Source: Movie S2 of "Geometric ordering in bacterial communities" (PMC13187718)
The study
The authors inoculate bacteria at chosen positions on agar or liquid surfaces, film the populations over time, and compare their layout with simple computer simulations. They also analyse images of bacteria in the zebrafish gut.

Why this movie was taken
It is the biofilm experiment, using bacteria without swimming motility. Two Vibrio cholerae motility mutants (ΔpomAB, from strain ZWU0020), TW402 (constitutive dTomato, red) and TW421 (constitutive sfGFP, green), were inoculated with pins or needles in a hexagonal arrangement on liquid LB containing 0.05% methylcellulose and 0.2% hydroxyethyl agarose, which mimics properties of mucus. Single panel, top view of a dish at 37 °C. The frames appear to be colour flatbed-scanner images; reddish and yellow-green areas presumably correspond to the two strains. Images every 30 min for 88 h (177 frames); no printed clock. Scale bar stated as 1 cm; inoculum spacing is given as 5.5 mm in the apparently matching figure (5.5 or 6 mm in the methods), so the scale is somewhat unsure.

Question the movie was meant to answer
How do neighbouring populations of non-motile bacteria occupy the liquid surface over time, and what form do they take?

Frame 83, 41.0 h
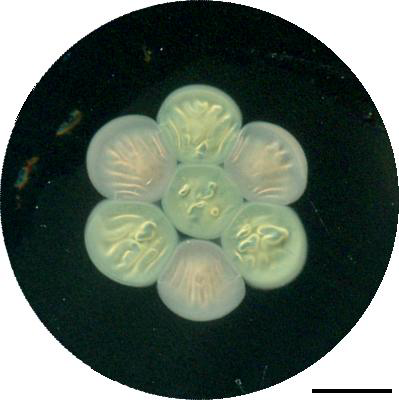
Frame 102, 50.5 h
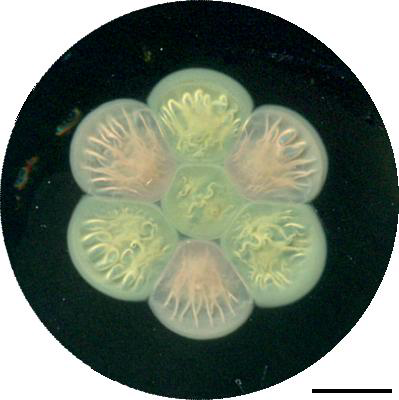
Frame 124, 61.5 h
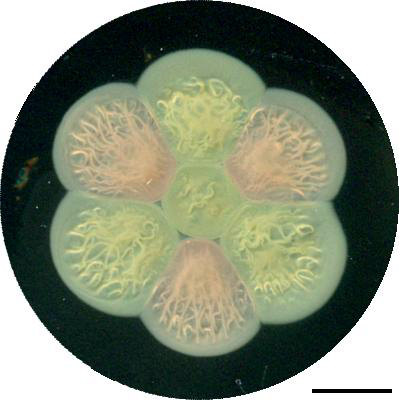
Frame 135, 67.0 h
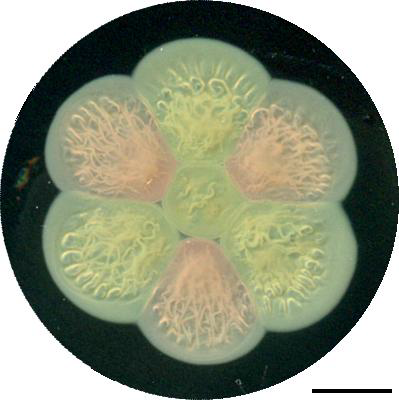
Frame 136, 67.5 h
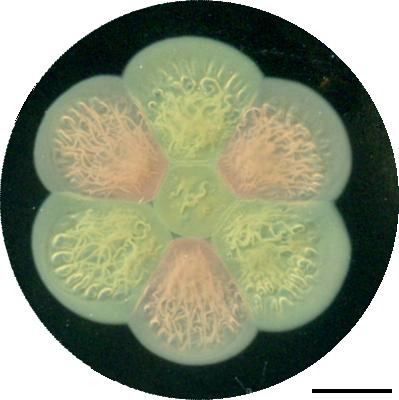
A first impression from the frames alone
Tiny pockets of open broth stay unfilled for about 47 h although biofilm edges surround them. Seen: dark gaps beside the bottom dTomato tip, and one between the upper left dTomato biofilm, the lower left sfGFP biofilm and the centre, persist from about 41 h to 88 h with little size change, while the free rims a centimetre away advance throughout. The gaps beside the upper sfGFP biofilm shrink much more. Inference: free surface was available, so lack of space alone cannot explain the stall of nearby inner margins. Growth there may be starved, or the matrix-bound edge may be too stiff to flow into a corner. This bears directly on the unresolved cause of the central colony's arrest.

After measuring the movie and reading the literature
Corner gaps between floating biofilms stop closing
Where three neighbouring floating cholera biofilms meet, closing of the small corner gaps slows almost to nothing between about 40 and 56 hours while the outer edges keep spreading, so that in this one dish three of six corners stay visible to the end, although they turn hazy and keep shrinking slowly.

Two limits come first. No chemistry, growth rate or stiffness is measured here, so the cause is untested; and the timing comes from one dish with six corners.

Seven floating V. cholerae biofilms spread until they press together, leaving six corners around the central one. The first reader said that some stay as open broth for 47 h with little change. Three of six corners do persist to 88 h, and the authors' fluorescence image shows the same three. They are not constant: the largest falls from 88 to 54 px between 41 and 50 h, then creeps to 27 px. Nor are they demonstrably open. All three brighten to roughly 75-80% of biofilm, well above what measured scanner blur predicts. Cells below the surface, a thin film or scattered light could do this.

The useful part is timing. Compared at the same size, corners close at about 0.65 px per hour at 40 h, 0.25 at 46 h and 0.04 at 56-62 h. A measure less sensitive to haze gives the same order. Outer rims slow by only about 40% and keep moving at 1.5-1.8 px per hour. The stall is not strictly simultaneous, since larger corners stop somewhat later. The three corners that survive are the three farthest from their inoculation points, but the differences are 3-8%, and the two displaced inocula also had smaller colonies early on than the upper ones. In a second dish six of six corners are dark at 68 h, with spacing and medium both changed. With swimming cells, the one corner available fills.

I favour a shortage or inhibitor in the crowded interior, at slightly under even odds. Outward fronts outrun inward ones before contact in six of six outer colonies, yet inward fronts clearly slow beforehand in only three, and outward drift of the floating colonies may explain much of the difference. Stiffening or compression is a serious rival, since wrinkles appear in the same hours. The reader's inference that lack of space alone does not explain the stall is reasonable, but bare surface is unproven.

The paper attributes arrest to contact. In the passages read it does not discuss the corners, though Fig. 3B shows them and Fig. S1E marks one as simulation-only. The nearest opened paper describes gaps between sibling Bacillus biofilms and nutrient-limited arrest. What remains new is the size-matched stall at three-way corners of a floating array: a modest new case. Oxygen or growth-rate imaging at a corner, and repeats with varied spacing in one medium, would settle it.

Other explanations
(a) Stiff, matrix-bound edges or compressive jamming prevent bending into a corner: about 0.3 as main cause. For: corners stay rounded-triangular; wrinkling of outer colonies begins around 35-42 h, the same window as the stall, and stiffening could also be time-dependent; swimming cells fill the same kind of corner (1 of 1, Movie S1). Against: 3 of 6 corners of the same strains in the same dish did close. Timing alone cannot separate this from starvation.
(b) Corners are covered by a thin film or underwater growth, so the visible stall is not a true one: about 0.2. For: 3 of 3 gaps reach roughly 75-80% of biofilm brightness, not explained by measured blur; the fluorescence display also shows undoubted outer biofilm rims as black (compare). Against: sharp gap borders in fluorescence at 88 h. Shed cells or scattered light could give the same haze.
(c) Constant-speed geometric filling merely delayed: under 0.05; at about 1 px/h all corners would have closed within roughly 10 h of 41 h.
(d) Optical artefact, drift or splice: under 0.02; independent fluorescence image and second dish agree.

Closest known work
Nearest opened: PMC8522905. Sibling B. subtilis biofilms on agar show a visible gap at 48 h that resolves by 96 h, and it states that nutrient limitation alone suffices to inhibit growth. Same: a temporary or lasting gap between kin biofilms with slowed facing edges. Different: two colonies, linear gap, agar, other species. What is left as new: three-way corners of a floating V. cholerae array, with time-dependent stalling measured at matched size, and persistence in the corners farthest from the seeds.
Also opened: PMC6613138, margin arrest by iron depletion in B. subtilis; PMC11896636, inter-colony zone from a diffusible antagonist in swimming Bradyrhizobium; PMC8157956, V. cholerae pellicle growth and wrinkling, no persistent corner gaps in the passages read; PMC9276766, animal cell sheets where inner tissue streams out at three-way junctions. Listing only, not opened: PMC9561665, PMC7824750, PMC13595988.

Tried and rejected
Absolute-threshold gap area: falls to zero as gaps brighten, mixing size with haze; replaced by half-depth area. My first wording, that all six corners stop together, was narrowed: in the three that close, speed must fall to zero on closure, and larger corners stall later, so only the size-matched comparison is kept. Interpolated drift correction gave a false brightness step at frame 136; native frames with moved windows were used. Outer notches as optical control: at 5-6 px width they mostly read 45-80, darker than gaps, but they are open on one side; enclosed early corners and synthetic blur are better controls. The blur model itself under-predicts early small corners at sigma 1-1.5 (39 h: 26-53 predicted, 66-82 observed), so some haze or edge taper is present already then. Ray values above 75 px from inner colonies pass through touching neighbours and were ignored. Movie S1 open-broth level was sampled in a bad region and is not used. One script stopped on an argument error and was rerun. Spacing as cause in Fig. S1D is not claimed: methylcellulose (0.15% against 0.05%) and hour differ too.

